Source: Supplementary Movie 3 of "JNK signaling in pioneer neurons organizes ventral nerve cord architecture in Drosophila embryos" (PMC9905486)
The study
The authors ask whether the JNK signalling pathway has a role in the morphogenesis and structural organization of the ventral nerve cord, part of the central nervous system, in Drosophila embryos. They change JNK activity genetically and examine the axon scaffold and the length of the cord.

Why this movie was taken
To follow JNK signalling in living embryos. The gene puckered (puc) is switched on by JNK activity and serves as an early readout of the pathway. The embryo is from a viable line, pucE69 I-Gal4 > UAS-GFP, in which GFP (shown in white/grey) reports activity of the puc enhancer. Single panel, whole embryo, anterior (A) left, posterior (P) right. Embryos were mounted ventral side down on an inverted confocal microscope; the methods give z-stacks with 2 µm steps every 6 min, but the exact interval and projection of this file are not stated. The printed clock runs from 0 to 240 min, with printed labels from stage 14 to stage 17. Scale bar 50 µm.

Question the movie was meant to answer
Where and when is the puc reporter active during these stages, and does its pattern change over time?

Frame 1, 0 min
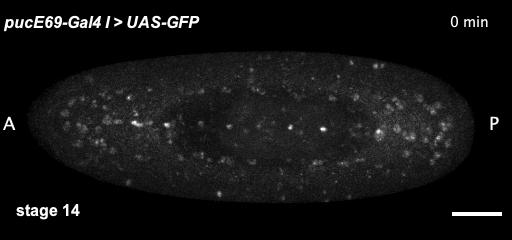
The system is the ventral nerve cord late in embryogenesis, when neurons and glia on either side of the midline have largely laid out a segmentally repeated ladder of axons. From other work, the cord then condenses, shortening toward the head by stage 17, and this depends on glia, hemocytes (embryonic macrophages) and extracellular matrix. In the JNK pathway, the kinase Basket activates AP-1, which switches on puc; Puc is a phosphatase that dampens Basket, so the readout is also a feedback brake. Gal4-driven GFP must be made and mature, and it persists, so it reports recent puc enhancer activity with a lag.

At stage 14, the enhancer is already active, but in few cells. Along the midline, bright and faint spots recur about every 30 µm, as expected if one cell or small group per segment is labelled. Their unequal brightness suggests that segments differ in onset or strength. These are probably midline neurons or glia, though GFP alone cannot identify them. Dimmer round cells cluster toward the head and tail and line both flanks of the cord. That arrangement resembles dispersing hemocytes, but peripheral or lateral neural cells remain possible. The movie will test whether this sparse pattern spreads, strengthens or shifts as the cord matures.

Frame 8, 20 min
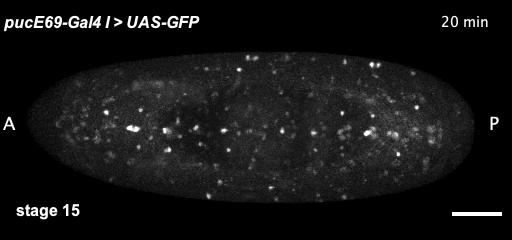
The cord has begun to condense, and more cells within it now report puc enhancer activity. The labelled midline cells keep their order but slide headward, by roughly 10 µm near the tail and only a few µm at the anterior end, so the labelled chain shortens by about 4%. The body wall is no fixed reference: its cells beside the anterior cord slide headward by about 10-14 µm, more than the cord cells next to them, while a bright posterior doublet moves only 3-4 µm.

From about 10 min, small compact cells brighten in place on both sides of the midline, some in roughly mirrored positions, and the posterior ones drift headward with the cord. They are probably lateral neurons switching the enhancer on in a segmental programme, though GFP maturation means activation came earlier. Several midline cells brighten too. From about 15-20 min, faint paired glows, probably salivary glands, appear beside the anterior cord.

The dim round cells change position between frames, and their flanking rows break up by 20 min. This favours migrating hemocytes over fixed neural cells, although depth changes could contribute. In other embryos, hemocyte dispersal coincides with the start of condensation and supplies its collagen IV (PMC10390342). Whether JNK drives condensation cannot be judged from this coincidence.

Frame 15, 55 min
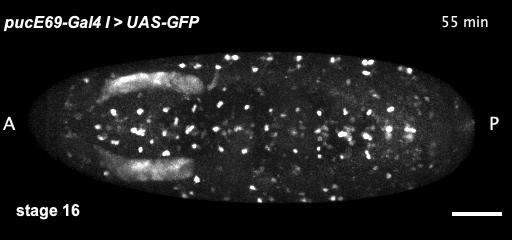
The nerve cord is condensing faster, while puc enhancer activity builds into a clear segmental pattern. The chain of midline cells shortens by about another 12%: posterior cells move roughly 24 µm headward, mostly after 30 min, while the most anterior bright cells shift about 5 µm tailward. Body-wall cells beside the anterior cord slide headward by 20-25 µm over the same period, against the local cord movement, so shortening within the chain is the sound measure of condensation.

Compact cells on either side of the midline brighten in place and fill out two roughly mirrored rows; visible labelled spots in the mid-cord segments more than double. These are probably the same neuron types in successive segments, accumulating GFP at different times. Midline VUM neurons and the aCC, pCC, RP2 and U neurons are known puc-expressing cells (PMC10713690), though this movie cannot tell which are labelled here. Repeated peripheral clusters in the body wall brighten too, perhaps sensory neurons or their support cells.

The paired organs beside the anterior cord are salivary glands by shape and position. Their signal climbs steadily, but many Gal4 insertions show vector-driven gland expression, so this need not mean JNK activity. Dim round cells are now sparser anteriorly, through movement out of depth or GFP loss.

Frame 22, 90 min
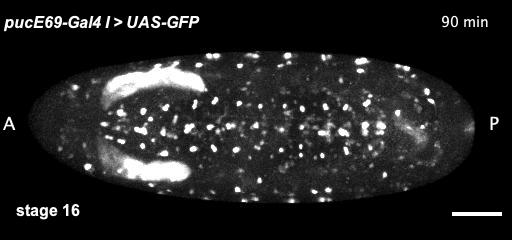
The nerve cord keeps condensing at a steady pace, and more of its cells become visibly labelled. The midline chain shortens by another 11-12%: its tail end travels about 28 µm headward, while its anterior end moves about 6 µm tailward. Spacing between successive midline cells falls in anterior, middle and posterior segments alike, by roughly a tenth on average, yet the anterior rows stay about as far apart. Shortening is therefore distributed along the cord, not confined to its tail.

The cells labelled earlier keep their order and stay bright, consistent with stable puc-enhancer-positive identities, though GFP persistence could hide a decline in activity. Smaller, dimmer cells join them between and beside the rows, raising the number of distinct spots in the mid-cord segments by about a third. From about 75 min, a fine curved process runs from near the midline out to the side of the cord, probably an axon filling with GFP. Body-wall clusters on both flanks also slide headward, most strongly near the glands, perhaps through head involution.

Salivary gland GFP climbs until it saturates, except at the front of one gland. From about 75 min, a diffuse elongated structure appears behind the retreating cord tip, possibly hindgut, either newly expressing GFP or uncovered by the cord's retraction.

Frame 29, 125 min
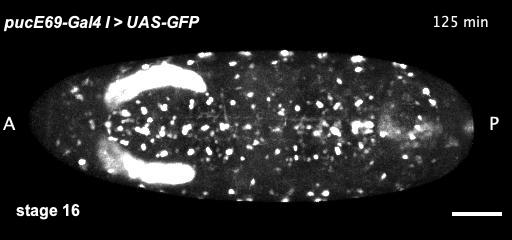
Cord condensation is slowing while the labelled cells keep their order within it. The midline chain shortens by only about 5%, roughly half the previous rate: its tail end travels about 13 µm headward, mostly before 115 min, and its front end shifts a few µm tailward. The last midline cells crowd into a compact block, as segments at the cord tip pack together.

The puc enhancer pattern is maintained in the lateral and midline cells, though persistent GFP could hide declining transcription, and further small labelled cells appear among them. From about 105-110 min, fine longitudinal processes join the transverse one in the cord, probably axons filling with GFP. This makes it likelier that at least some labelled cells are neurons. A thin strand also links small spots across the cord's anterior end; it could be an axon or an elongated cell.

Body-wall clusters keep sliding headward, more strongly anteriorly. At 125 min the whole cord lies about 4 µm to one side of its position five minutes earlier while the body outline stays put, perhaps a slight roll or the first muscle activity. The diffuse structure behind the tip changes from an oblique band to a broader patch, perhaps hindgut moving or shifting in depth.

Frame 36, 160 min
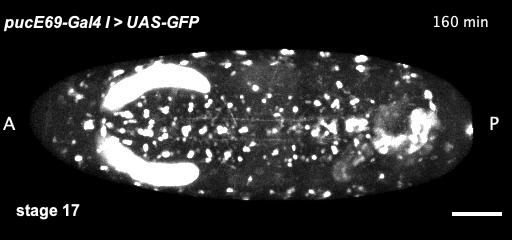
Nerve cord condensation has entered a slow phase, while the strongest new puc enhancer signal arises in the posterior, probably in gut. The midline chain shortens by only about 3-4%: its compact tail block moves 5-6 µm headward, and the most anterior cells shift about 2-3 µm tailward. In other embryos a slow, symmetric phase of shortening likewise follows the fast tail-to-head one and lasts for hours (PMC10390342). Cells labelled earlier keep their order and brightness, so their identities look settled, although stable GFP could outlast enhancer activity; more small cells beside them become visible.

Two fine longitudinal tracts beside the midline become clearer, consistent with axons accumulating GFP within the scaffold. At 135 min the cord jerks sideways by about 4 µm, its cells streaked across the body axis, and returns over the next frames. This is probably an early muscle twitch.

Behind the cord tip, the diffuse structure resolves into a loop around a darker centre. From about 135 min, one side and the rear brighten steeply, largely in place. This favours new expression over uncovering, probably in hindgut or associated tissue. From about 145 min, an oblique tube-like structure also appears beside the cord's posterior end, perhaps another gut segment or a Malpighian tubule. Whether this gut signal reflects JNK activity remains untested. The remaining dim salivary gland region also fills with GFP.

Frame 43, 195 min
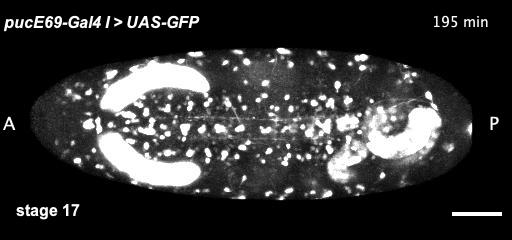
The strongest new reporter expression is now in the gut, while cord condensation continues slowly. Behind the cord tip, patchy labelled cells merge into a continuous, saturated crescent by about 185 min, probably as hindgut epithelium fills with GFP. The tube beside the cord's posterior end brightens in place throughout, somewhat faster after 175 min; discrete round cells also light up along the loop's dimmer limb. Gut regions therefore fill at different rates, although whether JNK or line-specific Gal4 expression is responsible remains unknown.

The compact midline tail block moves about 9 µm headward at a fairly even rate, while the most anterior midline cells shift 1-2 µm tailward. The chain therefore shortens by about 5%, from both ends but mostly from the tail.

The cord's labelled cells and longitudinal tracts persist. At 185 min the cord again swings about 5 µm sideways and comes back within 10 min, probably another twitch. A fine strand also emerges between posterior peripheral cells and the gut loop, perhaps an axon filling with GFP.

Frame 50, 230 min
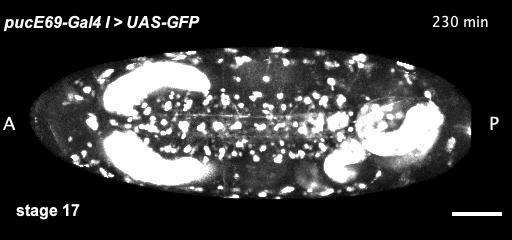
The cord is still condensing slowly and steadily. The midline tail block moves another 9 µm or so headward, while the most anterior midline cells shift 1-3 µm tailward, shortening the labelled chain by about 5%. The puc-enhancer-positive cells keep their order and the lateral rows persist, while more small cells become visible among and beside them, especially from about 215 min in the anterior cord. They are probably dim cells whose GFP has now built up, though tissue shifts may expose some. One longitudinal tract brightens into a nearly continuous line, consistent with axons still accumulating GFP.

The gut continues to change. The tube beside the cord tip saturates by about 220 min and curls more tightly, and the loop's front limb advances headward with the retreating cord, perhaps filling vacated space. A dim patch beside the tube also strengthens, possibly deeper gut.

The anterior tissue shifts abruptly: salivary glands and neighbouring cells jump briefly near 205 min and are displaced and smeared at 230 min. These are probably muscle twitches rather than morphogenesis; in other embryos, muscle activity begins with brief, isolated, one-sided twitches (PMC10713690).

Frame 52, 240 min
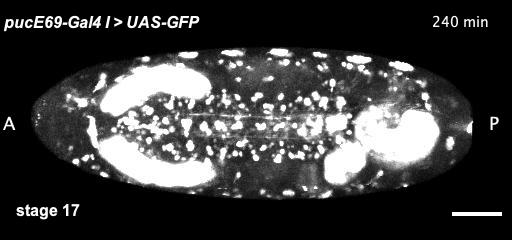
The late embryo is now moving, probably by muscle contraction, while the nerve cord stays nearly constant in length. The salivary glands shift in opposite directions: one extends tailward at 235 min as the other shortens, and both reverse by 240 min. Body-wall clusters come into view along one flank, then the other, as if the body rolls back and forth. These segmentally spaced clusters, perhaps sensory organs or oenocytes, are therefore probably exposed rather than newly expressing GFP. This reversibility strengthens the twitching interpretation.

The midline tail block moves no more than 1-2 µm, too little to tell from these movements. Cord cells keep their order, and both longitudinal tracts remain visible. The gut loop and neighbouring tube round up into fuller masses, probably through folding or gut contraction plus further GFP accumulation.

Across the movie, the labelled midline chain has shortened by nearly two-fifths. The early midline and lateral puc-reporter cells have persisted in order while many further cord cells were added around them; persistent GFP leaves late JNK activity uncertain.

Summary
JNK signalling switches on puc, whose phosphatase product restrains the pathway. GFP reports puc enhancer activity with a lag and persists after it. At 0 min (stage 14), a few midline cells, spaced roughly one per segment, are labelled, along with dim, moving round cells that are probably hemocytes. From about 10 to 55 min, compact cells brighten in two lateral rows in the nerve cord, and body-wall clusters light up. These cells then keep their order while the cord condenses, and further, smaller cells become visible among them until the end. The labelled midline chain shortens by nearly two-fifths: about two thirds of this comes before 100 min, mainly through headward movement of the tail end, and the rest slowly until about 230 min. A fine transverse process, probably an axon, is visible from about 75 min, and longitudinal tracts from 105-110 min. Salivary glands glow from 15-20 min and saturate mostly by about 90 min; gut tissue brightens strongly after 135 min. Abrupt sideways cord movements, probably muscle twitches, occur from about 125-135 min, and stronger movements from 205 min.

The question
The movie largely answers where and when GFP accumulates: sparse midline cells at 0 min; repeated midline and lateral cord cells plus body-wall clusters by 55 min; then continued addition of smaller cord cells and tracts. In the same mid-cord segments, distinct labelled spots rise from about 5 at 0 min to 27 at 55, 41 at 125 and about 60 at 230 min. The pattern therefore changes by addition and brightening throughout, fastest in the first hour, while condensation packs its cells closer. Some late additions may be earlier cells whose GFP only then became detectable. Outside the cord, salivary gland and later gut signals are added. When enhancer activity ends is not clear, because GFP is stable and bright tissues saturate. Cell identities, true JNK dependence and any role in condensation need markers and perturbation; VUM, aCC, pCC, RP2 and U neurons are known to express puc (PMC10713690).

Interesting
Gut regions fill unevenly: the loop behind the cord brightens from about 135 min, and the neighbouring tube appears from about 145 min but saturates much later. This could reflect regional JNK activation during gut maturation, or Gal4 expression peculiar to this line. The order is visible, its cause uncertain. Blocking JNK with dominant-negative Basket, and staining for puc transcript, would test it.

The fine processes emerge well after the cell bodies. A small set of labelled neurons may contribute axons to particular fascicles, with GFP filling them slowly. I am fairly confident they are axons; Fasciclin II and glial (Repo) co-staining, plus single-cell labelling, would test this.

About 70% of the shortening precedes the first abrupt movements, and spacing also falls within anterior segments, so condensation probably does not need muscle movement at first. In other embryos, the fast tail-to-head phase depends on collagen IV assembling around the cord and survives inhibition of glial or neuronal myosin (PMC10390342). JNK may still matter: excess activity in RP2, aCC, pCC or VUM neurons arrests condensation, whereas dominant-negative Basket there has no major effect on it (PMC10713690). I am moderately confident of the timing, because this is one embryo and a projected view. Tracking cells in 3D in paralysed embryos, and in embryos with altered JNK or collagen IV, would test it.

